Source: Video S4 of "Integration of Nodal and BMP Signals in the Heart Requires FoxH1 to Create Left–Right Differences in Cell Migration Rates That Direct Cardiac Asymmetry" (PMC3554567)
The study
The authors film the myocardial cells of the cardiac cone, the early disc-shaped heart, in living zebrafish embryos, track the cells, and test what Nodal and Bmp signalling do in their movement and in left-right asymmetry of the heart.

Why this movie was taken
It is one of a set comparing wild type with embryos altered in these pathways. This embryo carries one null copy of the Bmp ligand gene bmp4 (bmp4 Y180 heterozygote) and was injected with a morpholino against the Nodal ligand southpaw (spaw). The transgene Tg(myl7:eGFP) (written myl17 in the caption) labels myocardial cells green. Single panel, dorsal view, confocal time lapse, apparently merged to one plane per time point. First-frame labels: anterior top, posterior bottom, embryo's left on image left, right on image right. Filming starts at 19-20 hours post-fertilization, at 29°C; movies in the study average 4.5 h. 48 frames; frame interval and scale not given, no clock.

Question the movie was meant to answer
How do the myocardial cells on the left and right of the cone move, in what direction and how fast, and how do the cone's shape and position change, if at all?

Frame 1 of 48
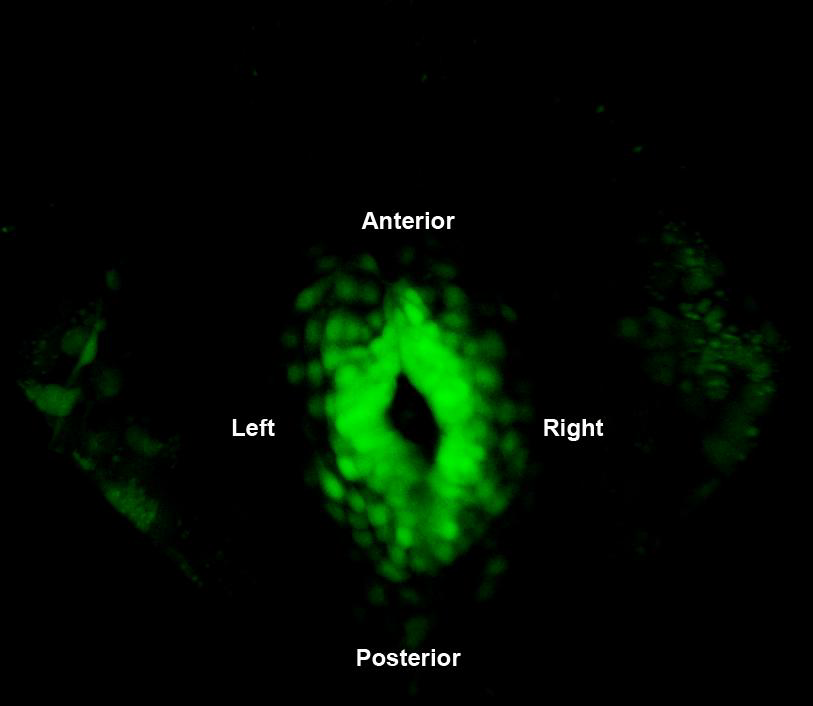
The myocardium is at the cardiac cone stage: the left and right heart fields have met at the midline and now form a ring around a central lumen, where endocardial precursors, invisible with this reporter, are expected. Myl7:eGFP marks differentiating myocardial cells. The brightest line the lumen in a thick band, and dimmer, separable cells form a looser rim. From other work, the cells around the lumen are largely ventricular and the outer cells atrial (PMC12539208); the rim's weaker signal probably reflects later differentiation, though depth could contribute.

The two sides touch in front of the lumen along a narrow seam and are joined behind it by a broader but dim bridge, so fusion is well advanced but probably still being consolidated. The cone is longer along the anterior-posterior axis and lies near the midline, with no clear displacement to either side, although its lumen is slightly oblique.

In wild type, southpaw-driven Nodal signalling on the left makes left cells migrate faster than right cells, and the cone rotates clockwise and shifts left and anteriorly as it becomes a tube (PMC9492702). Here the morpholino should remove that left-sided cue, while one bmp4 copy is lost. The test is whether remaining Bmp signalling, which also influences migration speed, can still bias cell movement. One frame cannot reveal speed or direction.

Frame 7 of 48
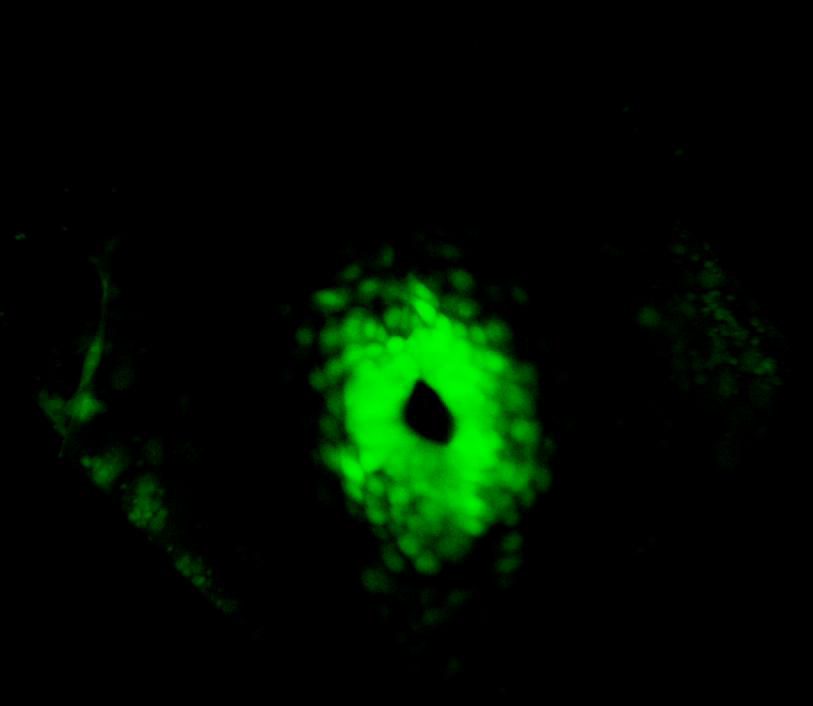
The cone is compacting around its lumen rather than moving to one side. The lumen shortens by about a third, mainly because its posterior edge advances anteriorly, and it changes from a slit to a rounder opening. Myocardial cells behind it advance about as far as that rear edge, while the anterior cells move much less, so posterior cells are probably converging on the lumen as the ring closes up.

The inner band thickens and brightens, filling in the thin anterior seam and the dim area behind the lumen, so the two sides are still consolidating their fusion. More rim cells become distinct, consistent with continuing myl7:eGFP accumulation as they differentiate, although some brightening could reflect cells changing depth.

The cone's rightward shift is shared by non-cardiac cells on both sides, so it is mostly embryo drift. The right flank advances somewhat further than the left, but the non-cardiac tissue beside each flank differs by about the same amount, so the embryo has probably turned slightly. The lumen keeps its original oblique tilt. No leftward shift or clear rotation of the cone itself is evident yet, as expected if Nodal is reduced, but too early to conclude.

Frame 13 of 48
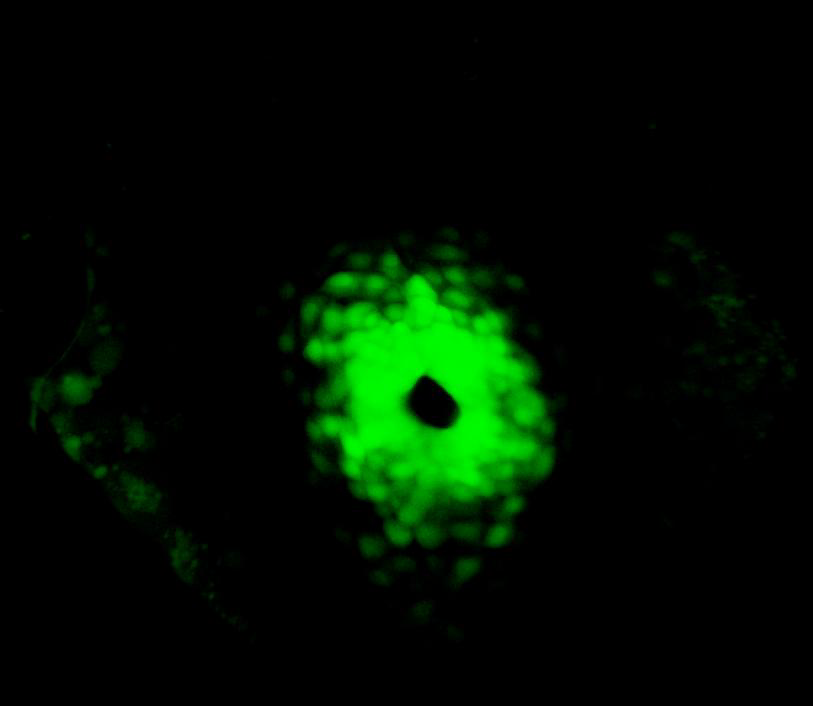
The cone is still rounding up, now mostly through the forward advance of its posterior and peripheral cells. Cells behind the lumen move anteriorly further than the lumen's front edge, which barely shifts, so the lumen shortens by about a fifth while keeping its width. Separate posterior cells draw toward the ring and line up as an arc across the midline, closing its rear border. This gradual change supports posterior convergence rather than a sudden contraction.

Rim cells on both flanks also advance, the left about one and a half times as far as the right. Non-cardiac tissue beside the left flank also outpaces that beside the right, by a similar amount, so this is probably a small turn of the embryo rather than a faster left myocardium. The flanking tissues also begin to separate laterally. The cone widens slightly as dim rim cells become visible, probably through further reporter accumulation.

The lumen looks more oblique, but its rounding could explain that, since rim cells show no matching rotation. The cone remains near the midline, consistent with a weakened Nodal cue; how much Bmp contributes cannot be judged here.

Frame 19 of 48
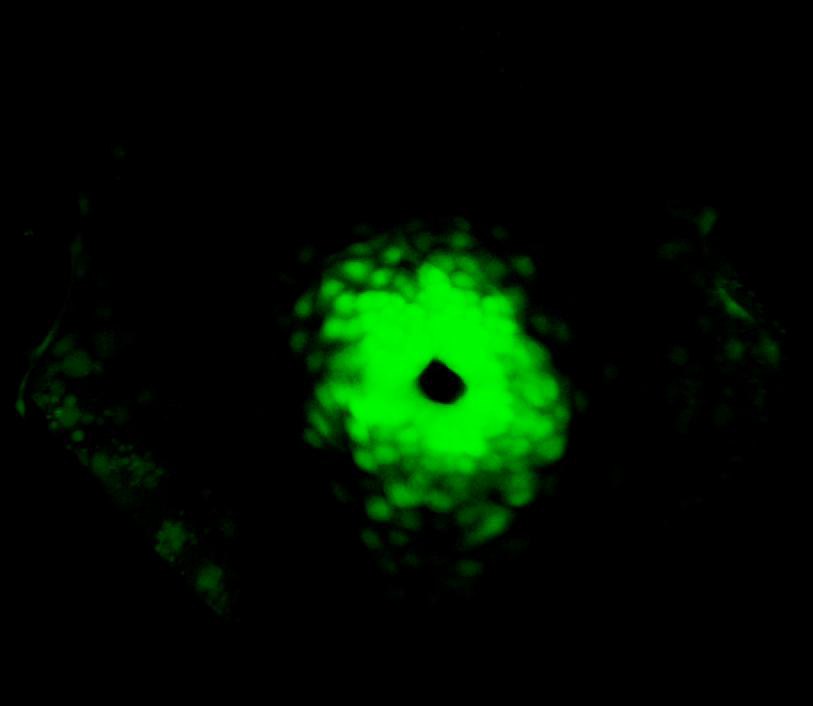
The myocardium is still compacting from back to front, and most of this comes from cells behind the lumen. An elongated cell at the posterior border advances roughly twice as far as the lumen, while the anterior rim moves least, so the cone shortens along its anterior-posterior axis. Scattered posterior cells tuck in against the ring, probably extending the convergence that completes fusion. The lumen loses about a quarter of its area and rounds further; the inner cells are probably packing more tightly around it, though the saturated signal hides their boundaries.

The left flank again advances further than the right, by nearly twofold, with a shared rightward shift. The non-cardiac tissue beside the left flank also advances further than that beside the right, which accounts for most but perhaps not all of the difference. Because the flanking tissue on both sides moves anteriorly nearly as far as the lumen, much of the lumen and flank displacement is probably embryo drift; the posterior advance clearly exceeds it. A faster left flank would, in wild type, come with leftward displacement and clockwise rotation. Neither appears, so this is weak evidence for any residual left bias, and it does not separate out the effect of losing one bmp4 copy.

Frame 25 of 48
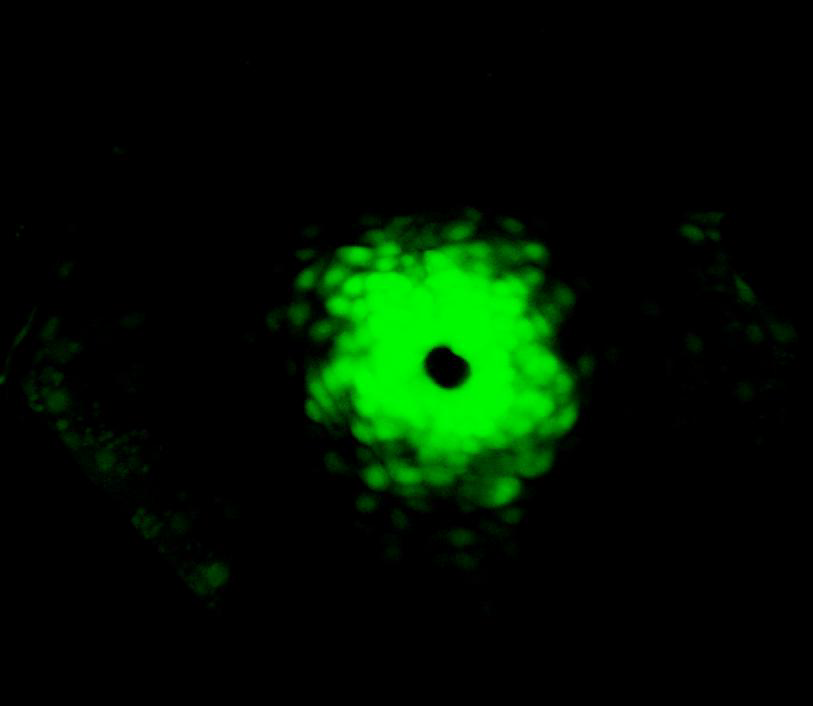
The myocardium keeps drawing in from behind, but the lumen has almost stopped closing. Posterior border cells, including the elongated cell tracked earlier, again advance up to twice as far as the lumen and close the gap to the ring. The lumen only rounds off slightly, so closure has at least paused while the rim catches up.

Rim cells on both flanks also advance further than the lumen, while cells at the anterior edge move least. Those on the anterior right also spread outward, so the cone becomes broader toward the front. The rim may be sliding forward around a steadier core, although tilting of the cone could look similar in this projection.

The left and right flanks now advance by similar amounts, so the left lead seen over the two previous intervals was not sustained, and the lumen shifts only slightly rightward. Flanking tissues keep separating laterally as well as drifting anteriorly, so simple embryo drift does not explain all their motion. No leftward displacement or sustained rotation appears, consistent with a reduced Nodal bias.

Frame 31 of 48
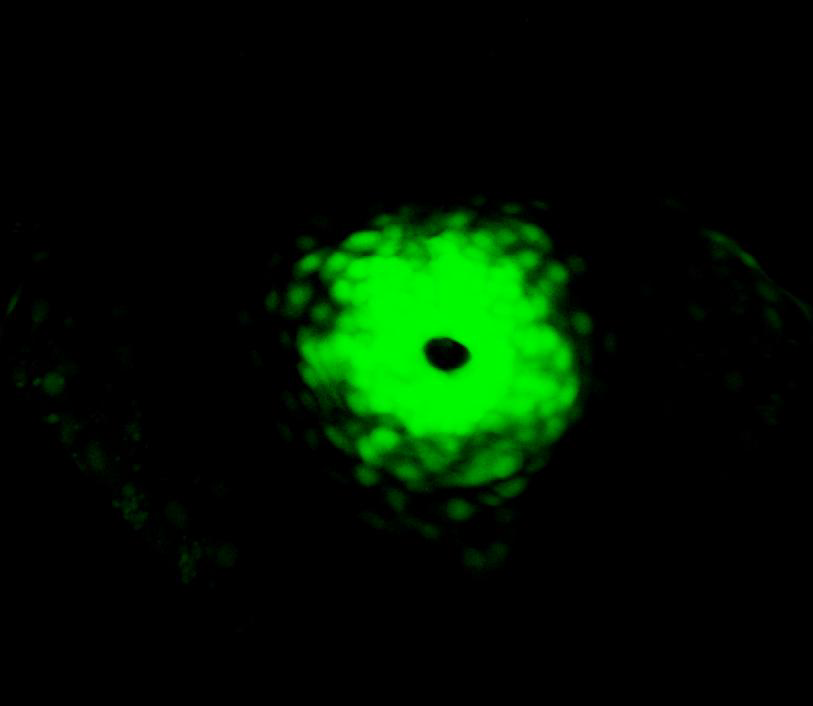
The myocardium keeps advancing from behind, and the lumen starts closing again along the anterior-posterior axis. Its rear edge moves forward about twice as far as its front edge while its width holds, leaving a transverse oval. The pause in closure was therefore temporary.

Posterior border cells move forward about one and a half to two times as far as the lumen's centre and merge into a continuous, curved rear margin. The anterior edge moves least and the cone broadens slightly. Faint myocardial signal now shows just inside the lumen's front edge, which makes tilting or folding of the cone more likely: a tipped ring would look foreshortened, with its deeper wall exposed. Converging posterior cells could still contribute, and this projection cannot separate the two.

The left and right flanks again advance by similar amounts, mainly anteriorly, and so does the non-cardiac tissue beside them, so there is no left-right bias to explain. The lumen stays at the same left-right position, consistent with lost Nodal guidance, and its changing outline does not establish rotation.

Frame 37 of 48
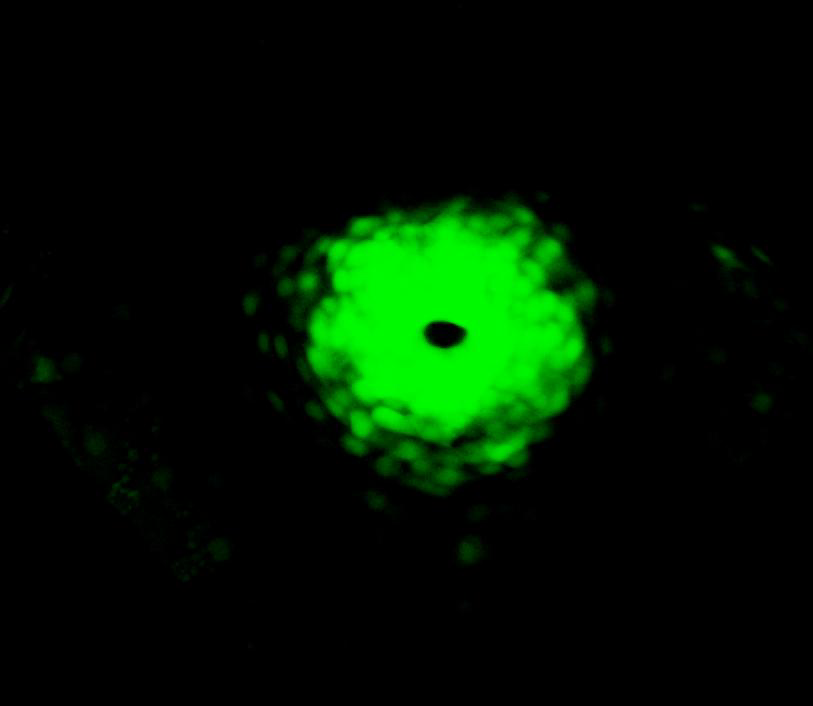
The right flank now surges forward. Its cells advance about twice as far as the lumen and more than twice as far as left flank cells. The non-cardiac tissue beside the right flank shows no such lead, so this belongs to the cone, as active movement or as tilting of its right side. The cone turns slightly anticlockwise in dorsal view, opposite to the normal sense, by only two to three degrees.

The posterior myocardium also packs up against the core, and the lumen keeps closing gradually. Cells behind the ring move forward roughly one and a half times as far as the lumen and join its rear margin. Of two scattered cells behind it, one heads toward the ring while the other barely moves. The lumen loses about a fifth of its length with little change in width.

A bright cell at the left-posterior rim lies lengthwise along the ring, with a dark cleft opening between it and the core. The rim may be buckling or sliding against the core; in wild type, the right side of the disc folds under as the tube forms (PMC8230053). However, the faint signal inside the lumen has gone, which weakens my earlier evidence for tilting.

Outer left rim cells shift toward the midline while the lumen stays put. There is no leftward displacement, so the reduced Nodal bias still fits.

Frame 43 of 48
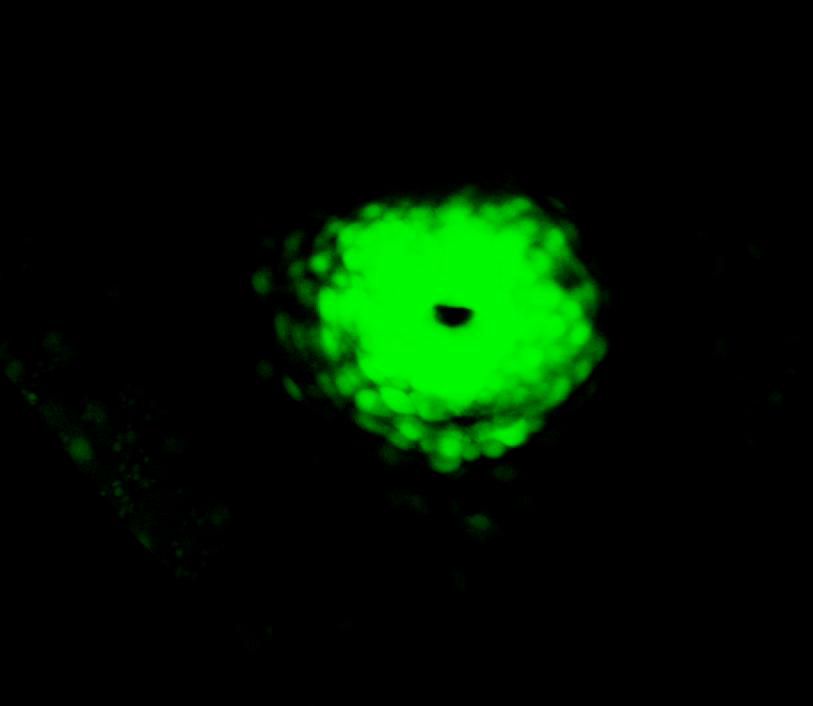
The core, lumen, left flank and posterior rim now advance together, while the right flank nearly stalls. Left flank cells move about as far as the lumen, and right flank cells less than a third as far. This reverses the previous interval: the right side keeps its lead position while the rest catches up, and the cone turns back by two to three degrees. The tissue beside the left flank also outpaces that on the right, but by less. An alternation like this looks more like rocking or tilting of the cone than a steady left-sided bias.

The shortening has moved to the front. The tissue behind the lumen keeps its length, but the anterior edge moves only about half as far as the lumen, narrowing the tissue ahead of it. Myocardium also flattens and dents the lumen's front edge, trimming the opening slightly. Together these partly revive tilting or folding as an explanation, although anterior packing could look the same.

Behind the core, a dark cleft widens near the midline, and the rim beyond it resolves into bright, rounded cells. The rim is probably separating from the core as a distinct layer or fold; their brightening could reflect reporter accumulation or a change in depth.

Outer left rim cells continue toward the midline. The cone and lumen shift slightly rightward, and the expected leftward shift is still absent.

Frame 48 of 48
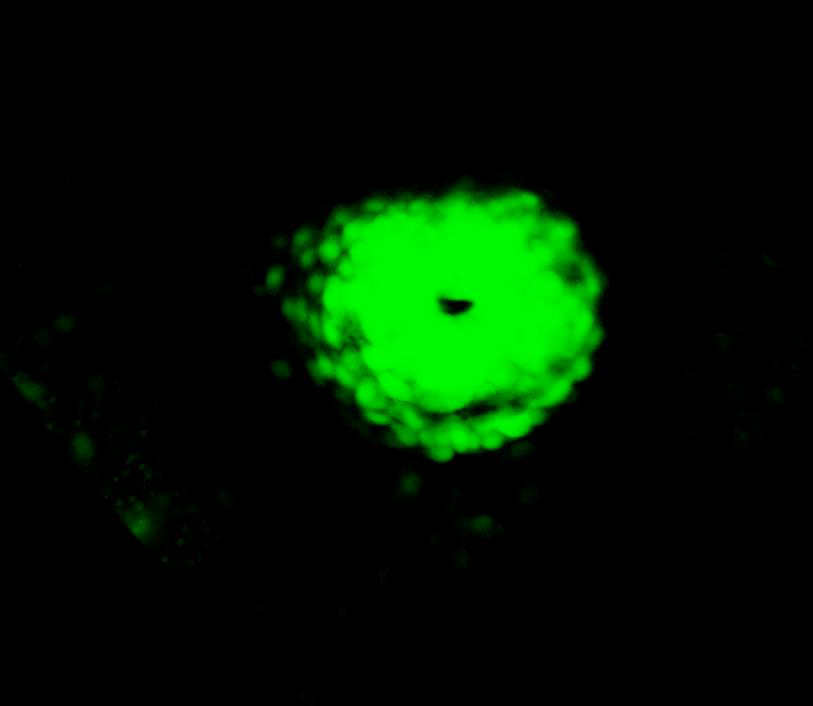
The myocardium is still closing around its lumen, and its outer left cells keep drawing in toward the core. Several move medially further than the lumen and nearby non-cardiac tissue, while the outer right rim moves little and mainly anteriorly. This continues the gathering of left rim cells, although depth changes could contribute.

The lumen loses about a quarter of its length, mostly as its rear edge advances, and narrows slightly. Its front edge remains indented. The posterior rim and lumen advance together, and the anterior edge now nearly keeps pace. The cleft behind the core extends toward the right, and a second dim gap opens between rim and core on the left flank, so the rim increasingly looks like a separate layer or fold. That supports early folding, but this projection cannot prove it.

The movie ends with a compact, nearly symmetric cone near the midline, without leftward displacement or coherent rotation. This fits loss of the Nodal cue. Any residual Bmp signalling imposes no obvious direction here, but the bmp4 contribution needs comparison with spaw morphants carrying two bmp4 copies and with cell-tracking speeds.

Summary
The zebrafish heart tube arises from a myocardial cone whose left and right halves fuse around a central lumen. In wild type, southpaw/Nodal signalling speeds up left cells, so the cone rotates clockwise and shifts left and anteriorly. Here southpaw was targeted and one bmp4 copy was lost. No interval is given, so I use frame numbers; frames 1 and 2 show the same time point, and if this movie matches the study's 4.5 h average, frames are about 6 min apart.

At frame 1 the cone is longer than wide, with a thin anterior seam and a slit-like lumen. By frame 13 the seam has filled and the lumen has rounded. Over the movie posterior cells advance nearly twice as far as the anterior edge, so the cone shortens somewhat and broadens more. The lumen closes mostly from behind, becoming a transverse oval by frame 31. In frames 31-37 the right flank surges forward, then nearly stalls in frames 37-43 while the rest catches up. From frame 37 a cleft separates posterior rim cells from the core. Myl7:eGFP rises while non-cardiac signal fades overall, so continued differentiation is more likely than a change in display. The cone ends compact, wider than long and still largely disc-like.

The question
Partly answered. Left and right flank cells both move mainly anteriorly, and over the whole movie by nearly equal amounts, about half the cone's initial length. The lead alternates: right in frames 1-7, left in 7-19, neither in 19-31, right in 31-37, left in 37-48. The early differences are mostly shared by the tissue beside each flank; the right surge is not. Net rotation of the rim is only about 3 degrees. By the same measurement, the companion wild-type movie shows left cells moving anteriorly about four times as far as right cells and a clockwise turn of about 27 degrees, with clear leftward displacement. The companion spaw morphant shows no clockwise turn or leftward shift, like this embryo. The lumen advances by almost 40% of the cone's initial length, but flanking tissue advances about three-quarters as far, so much of that is shared with the embryo. The lumen also moves slightly right, never left. Outer left rim cells draw medially in frames 31-48. All this fits a lost Nodal bias. Absolute speed cannot be given without scale and interval, and bmp4's contribution needs sibling controls.

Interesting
First, the two flanks take turns, most clearly when the right side surges and then stalls (frames 31-43). The cone may rock or tilt as it folds, or its halves may move in bursts without Nodal to favour one. I am confident of the motion, not the cause. Track cells in 3D with a reference outside the heart, in many spaw morphants with and without bmp4 loss.

Second, a cleft opens between posterior rim and core (frames 37-48), extending rightward, and a second gap opens on the left flank by frames 46-48. They may be early folds, suggesting that folding can begin without strong Nodal bias. I am moderately confident there are separate layers, less so of folding. Use optical cross-sections with a membrane marker, plus a laminin or atrial myosin stain.

Third, the rim compacts unequally. By frames 37-48 the right edge is smooth and dense, while the left rim, especially anteriorly, keeps loose, separable cells. This could be residual left-right information, or tilt. A few weakly labelled cells also remain behind the ring at frame 48; they could be late-differentiating venous-pole cells or unrelated. Confidence is low. Measure rim spacing in 3D, and photoconvert the stragglers and test for Isl1 and atrial myosin.

